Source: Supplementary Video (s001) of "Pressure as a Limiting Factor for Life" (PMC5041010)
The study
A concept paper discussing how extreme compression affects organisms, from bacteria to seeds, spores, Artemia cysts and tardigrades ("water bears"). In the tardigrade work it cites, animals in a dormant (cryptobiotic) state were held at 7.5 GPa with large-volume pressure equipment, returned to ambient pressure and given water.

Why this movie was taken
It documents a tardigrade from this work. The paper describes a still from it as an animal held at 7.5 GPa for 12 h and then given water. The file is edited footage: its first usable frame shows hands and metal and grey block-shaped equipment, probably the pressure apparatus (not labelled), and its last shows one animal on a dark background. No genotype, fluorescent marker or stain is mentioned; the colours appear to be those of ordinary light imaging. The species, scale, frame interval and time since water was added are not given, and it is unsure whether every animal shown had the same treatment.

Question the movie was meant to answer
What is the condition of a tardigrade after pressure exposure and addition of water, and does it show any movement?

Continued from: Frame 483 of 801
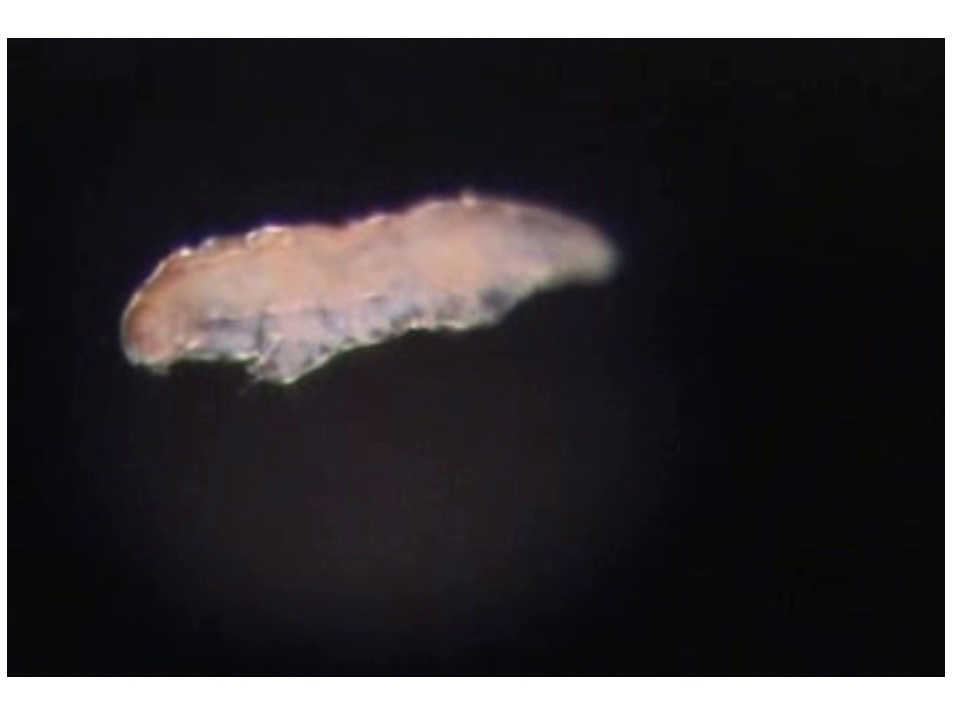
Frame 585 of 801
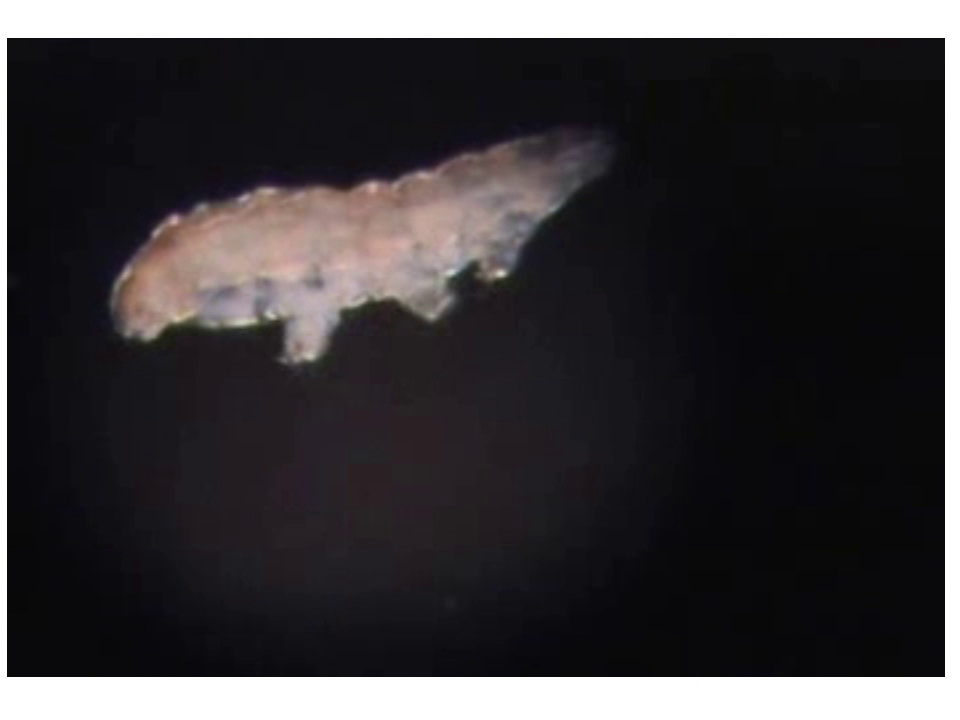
The tardigrade is alive and stepping in a coordinated rhythm, even though it goes nowhere. The front three visible legs each repeat one cycle: reach forward, sweep rearward while extended, then return tucked in. Each cycle takes about 26 to 28 frames. The strokes start in order from back to front, third leg, then second, then first, through about four rounds. In other work, walking tardigrades and most of their arthropod relatives also step in a back-to-front wave along each side (PMC8427173). Probably the ventral nerve cord, with its ganglion for each leg pair, is timing the leg muscles, while body-fluid pressure helps push each leg out.

Meanwhile the front end sweeps down, levels, dips again, rears steeply and then stretches out while still raised, as the rear stays nearly in place. Swelling could not reverse direction like this. Muscles along the back and belly are probably contracting in turn, with the back shortening as the front rears.

The missing progress is probably a problem of footing. The animal is seen in profile, so if the view is from above it lies on its side, and its legs stroke water instead of the floor. Tardigrades also lose their grip on overly firm agarose (PMC11410187). Weakness from damage can't be excluded, and brief activity doesn't show lasting recovery.

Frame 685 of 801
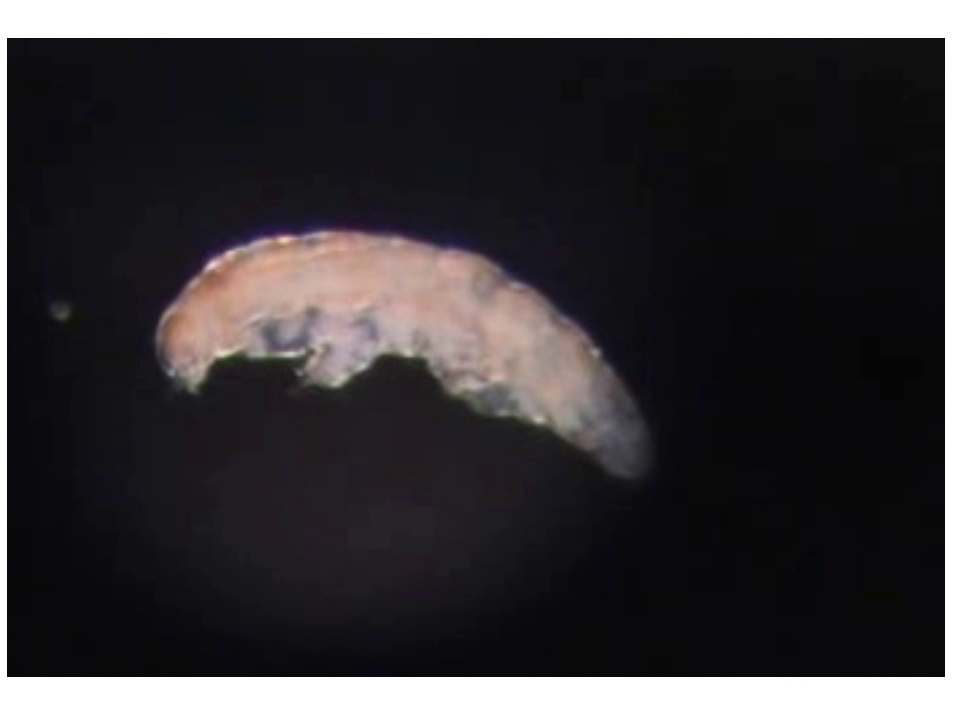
The tardigrade keeps moving, and its body bending now dominates over a less even leg rhythm. It rears once more, levels, curls its front down toward the belly, partly straightens, then curls down again. Its back supports the earlier muscle explanation: the cuticle bunches into scallops while the front is raised, as shortening dorsal muscles would cause, and smooths as belly muscles probably shorten and stretch the back.

The legs still sweep rearward while extended and return tucked in, so what might look like neighbours trading places is one leg finishing its stroke beside the next one starting. The spacing is looser than before: the legs stay folded for a few frames while the front is curled, then stroke again in the same back-to-front order. The nerve cord is probably still producing the stepping rhythm, with pauses while the trunk bends.

The rear keeps nearly the same distance from a nearby speck, within about a twentieth of the body length, so the body's shift in view is probably stage movement or shared drift, not walking. Perhaps the hind legs are holding on while the front searches for a foothold, but no claw contact can be seen.

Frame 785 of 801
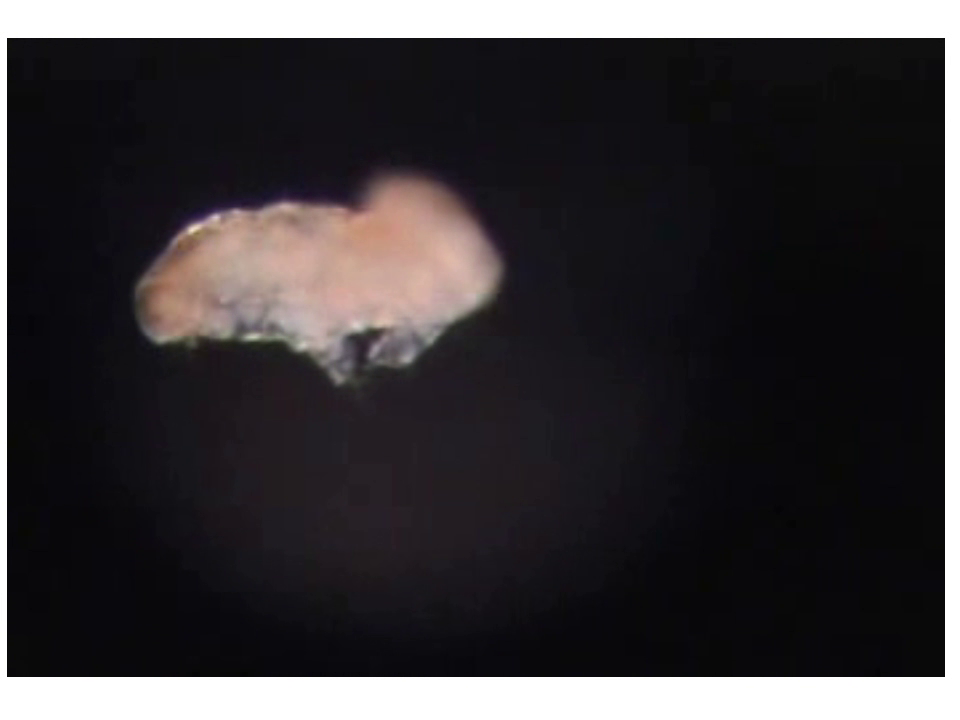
The tardigrade is still alive and vigorous, cycling its legs and then arching its front end back over itself. It first levels and extends its pale, tapered snout while the legs keep sweeping rearward and returning. The timing has changed: the first and second legs now at times stroke together, where earlier they followed one another. In other work tardigrades vary their leg coordination with speed and footing, so this need not mean damage.

The front then shortens, blunts and rears until a deep crease forms in the back. Dorsal muscles are probably contracting strongly while the body fluid bulges the belly side. Some of the shortening is only apparent, because the front leaves the focal plane. Such deep, reversible bending suggests an intact cuticle and sealed body cavity.

The rear held its distance from the speck until the rearing, so the legs again produced no net walking; then the speck disappears, removing that reference. The animal is probably floundering without footing, though weakness from damage remains possible.

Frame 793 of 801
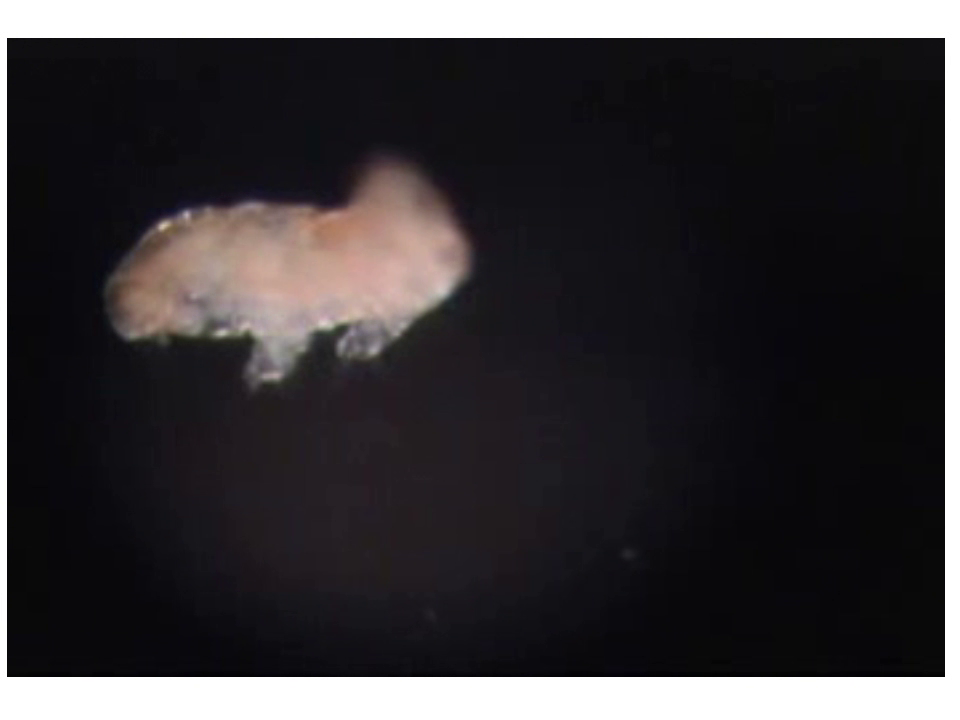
The tardigrade is still alive. It sweeps one leg rearward in another power stroke while its front rears a little further. The longer leg swings toward the rear and a gap opens to the leg in front, which barely shifts. Leg muscles probably drive the sweep under local nerve control, as in the earlier strokes. Most of the change comes in a single jump, though, so an opposite-side leg replacing the first could look similar. The brief stillness beforehand is a repeated video image, so it says nothing about a pause in the animal.

The front narrows and its raised tip climbs slightly while the body grows no longer, and the crease in the back remains. Dorsal muscles are therefore probably still contracted, with fluid pressure pushing up the shortened front, though turning in depth may add to the effect.

A power stroke should push the body forward if the claws hold. Specks are visible again, and the rear keeps its distance from one during the sweep, so the body's rearward shift is shared drift and the leg gains no ground. That favours slipping or pushing against water, but doesn't exclude weakness. Movement is clear; lasting recovery is not shown.

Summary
A dry tardigrade tun has almost no free water, so its molecules barely move and its metabolism all but stops. That probably let its structure survive compression that would be expected to kill an active animal. Movement afterwards needs water, sealed membranes, ATP, nerves and muscles pulling against body fluid.

No frame interval is given, so times are frame numbers. In frames 1-173, what is probably the press is opened and a finned solid body, with a flat central block that may hold the sample, is moved to a dish. In frames 283-379, a dropper enters a dish under the microscope, but no water is seen leaving it. Around frame 383, a still clump appears, probably several tuns. A cut at frame 449 then hides the revival.

From the first frames after that cut, one unfolded animal strokes its legs rearward while its front lowers and reaches forward by 483. Through about frame 600, the front three visible legs step in a back-to-front order, one round every 26-28 frames. The front dips, rears, curls toward the belly around 645-685 and arches back by 785, creasing the back deeply. The animal makes no clear headway. The images from 793 to 801 are practically identical, so the last stillness may be a held frame.

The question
The tardigrade shown is alive and moves vigorously. Its muscles work, and the ordered leg rhythm means its nerve cord probably does too. Frames 483, 585, 685, 785 and 793 show this: the front reverses direction repeatedly and each leg cycles through reach, rearward sweep and tucked return, which swelling or drift could not produce. In other work, walking tardigrades step in the same back-to-front order (PMC8427173). The body bends deeply and reversibly, suggesting an intact cuticle and body cavity.

The movie answers the movement part clearly but the pressure part only partly. Cuts separate the press, the clump (frame 383) and the moving animal, so its exposure and rehydration rest on the paper's description. With no control animals, it cannot give a survival rate or show walking over ground, feeding, reproduction or lasting recovery.

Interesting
First, the legs step in good order, yet the rear stays within about a twentieth of a body length of a nearby speck whenever that speck is visible. The animal is seen in profile, so it may be lying on its side and stroking water; its claws may also slip, as tardigrades lose grip on overly firm agarose (PMC11410187). Weak muscle is still possible, but poor coordination now looks less likely; my confidence is moderate. Filming pressed and unpressed animals, upright, on soft agarose and on smooth plastic would separate these.

Second, the front rears and curls while the rear stays nearly still (frames 585-785). The hind legs may hold on while the front searches, or hind muscles may recover later; my confidence is low. Side views of the hind claws, with muscle or calcium imaging where possible, could test this, alongside unpressed controls.

Third, the probable tuns sit packed together and pigmented (frame 383). Inner animals may be sheltered from fast drying or rewetting, and the pigment, if carotenoid, may limit oxidative damage, as suggested for another tardigrade (PMC11313143). This is speculative. Survival of single and clumped tuns could be compared, and Raman spectroscopy could measure carotenoids before and after pressure.

